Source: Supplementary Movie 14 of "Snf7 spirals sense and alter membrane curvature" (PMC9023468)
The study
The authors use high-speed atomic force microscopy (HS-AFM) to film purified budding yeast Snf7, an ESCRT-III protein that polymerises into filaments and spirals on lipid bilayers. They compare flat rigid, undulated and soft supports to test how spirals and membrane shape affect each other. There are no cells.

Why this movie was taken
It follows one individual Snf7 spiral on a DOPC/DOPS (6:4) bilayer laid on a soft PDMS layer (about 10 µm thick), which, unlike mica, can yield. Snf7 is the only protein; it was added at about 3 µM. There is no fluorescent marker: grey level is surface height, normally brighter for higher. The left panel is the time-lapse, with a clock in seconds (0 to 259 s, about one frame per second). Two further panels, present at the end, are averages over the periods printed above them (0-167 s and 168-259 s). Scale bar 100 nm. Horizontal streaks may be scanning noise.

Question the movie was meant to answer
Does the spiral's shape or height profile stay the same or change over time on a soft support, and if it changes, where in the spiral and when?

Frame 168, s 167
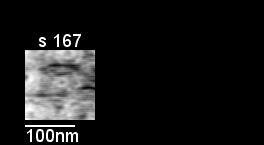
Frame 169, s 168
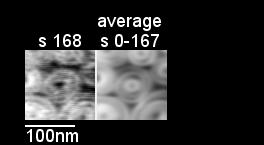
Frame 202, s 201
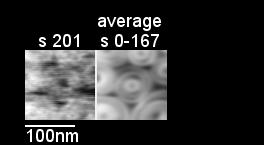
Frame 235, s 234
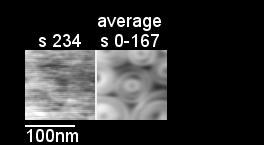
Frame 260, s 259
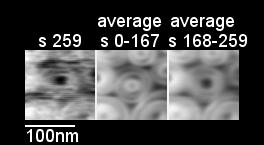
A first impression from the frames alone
Core switches from slightly raised ring to persistent pit within about one frame. Seen: the inner ring with its small dip is crisp at 167 s. At 168 s a pit lies within its footprint, and it recurs in every well-tracked stretch to 259 s without refilling. Because the first state stands slightly above the outer turn, the profile changes sign and does not merely deepen. Inference: this looks like snap-through between two long-lived states (about 167 s, then at least 91 s), with only Snf7 present. Buckling into the soft support is the leading reading. Detachment or outward relaxation of the inner turn remains possible, because the pit is only slightly lower than the deepest membrane gap in the second average.

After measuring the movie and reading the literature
Snf7 spiral core suddenly dips on soft support
The centre of one Snf7 protein spiral, slightly raised for almost three minutes, becomes a lasting pit within about one second, an event that the authors themselves report and plot as buckling of the spiral's inner turn.

The decisive test of the mechanism cannot be run here: display movies do not give calibrated heights, so the pit floor cannot be compared properly with bare bilayer. The substitute is mixed. Over the whole second average the pit is only slightly deeper than the membrane gaps; it is clearly deeper at 168-200 s, but in Movies 13 and 15 it is shallower than the deepest gaps.

Snf7 is the main filament protein of ESCRT-III, which bends membranes away from the cytoplasm. Its flat spirals have long been thought to be loaded springs that can leave the plane. This movie follows one spiral on a soft PDMS-backed bilayer. The first reader saw its raised core become a lasting pit in about one frame.

That observation is right for this spiral. The core was above its collar in 168 of 168 frames, still +43 grey levels at 167 s, and -66 at 168 s. It stayed below in 91 of 92 later frames. The step exceeded all 77 control positions, and the surroundings did not move. A contrast-normalised test agrees. The pit is smaller in its first frame, then widens and shifts by about 5 nm, so the onset is sudden but the shape goes on changing.

Abrupt core drops occur in all 5 PDMS spirals measured, which the authors selected for this behaviour. The change from raised to pit occurs in 2 of 5, Movies 14 and 15. Movie 13 mostly widens, and the Movie 17 spiral, which has Vps2 and Vps24, was already a pit. Only Movie 16 reverses, refilling after all four pits. On the rigid planar support, one well-tracked spiral shows no comparable step (score 1.8 against 5.7-6.6). Three others agree but were poorly tracked, and these cores were already open.

Buckling of the inner turn remains the best explanation, at about 75%. It rests on Movie 16's refilling, the paper's calibrated profiles and its statement that buckling was never observed on mica. Loss or sideways relaxation of the turn is not excluded for this event. Snap-through, energy release and the filament's path are untested here.

None of it is new. The movie's description names the out-of-plane transition. The paper describes the innermost ring suddenly becoming an indentation, and Fig. 8b-d plots what appears to be this spiral. Fig. 6 adds related inner-turn dynamics on PDMS. Simulations and static microscopy had already linked flat and conical ESCRT-III spirals. The reader independently recovered a headline result of the source paper.

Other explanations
1. The innermost turn is lost or detaches, exposing bare bilayer: about 15%. For: the ring vanishes; this event is not reversed within 91 s; pit floor near gap level here and above the deepest gaps in Movies 13 and 15 (3 of 3 one-way Snf7 movies give some support). Against: 4 of 4 pits refill in Movie 16, though that is another spiral; at 168-200 s this pit is below all detected gaps; the source's profile is 1-2 nm below the outer turn.
2. The inner turn relaxes outward in the plane, opening a hole: about 9%. For: the pit widens and shifts about 5 nm, the source plots a diameter increase, and Movie 13 widens with little deepening. Against: the collar rises only about 5 grey levels at 9 and 14 px, with no clear new turn. Not excluded, because a merged turn could be unresolved.
3. Drift, splice, clipping or display scaling: under 1%. Against: local step beyond 77 of 77 control positions, zero shift of surroundings, little clipping, normalised jump 2.6 against at most 0.89 at 31 of 31 controls. Tip force as the trigger of a real event is untested.

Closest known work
Nearest: PMC9023468 (source, opened): same movie, same sudden transition, same buckling reading. Nothing of the finding is left as new; the word 'snap-through' was not seen, but sudden, stable and reversible transitions are stated. PMC6806514 (opened): simulation; a flat-to-tilted change of filament geometry buckles the membrane, while a flat spiral alone gives only a shallow buckle; no experiment. PMC4073282 (opened): static deep-etch EM of flat and conical ESCRT-III spirals in Vps4-depleted cells; similar end shapes, no real-time switch. Search results only, not opened: PMC9612822, PMC7260168, PMC11919738. Chiaruttini 2015 (loaded spiral springs) is cited in a paper read but was not found in the search.

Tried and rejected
Precursor before the switch: small fall in core contrast in a partly blurred stretch, not established. Refilling after the switch: gaps fade equally. Duplicate of Movie 15: same size and length, different content. Lateral jump: zero shift. First alignment included scale-bar rows and inflated its quality score; redone. Movie 17 failed in a check and was measured in a check. First rigid-support trace used the darkest spot and a smoothed panel, which could hide a switch; repeated on raw frames with positive controls, where one core was well tracked, one ran to the panel edge and two drifted by about 17-21 px.

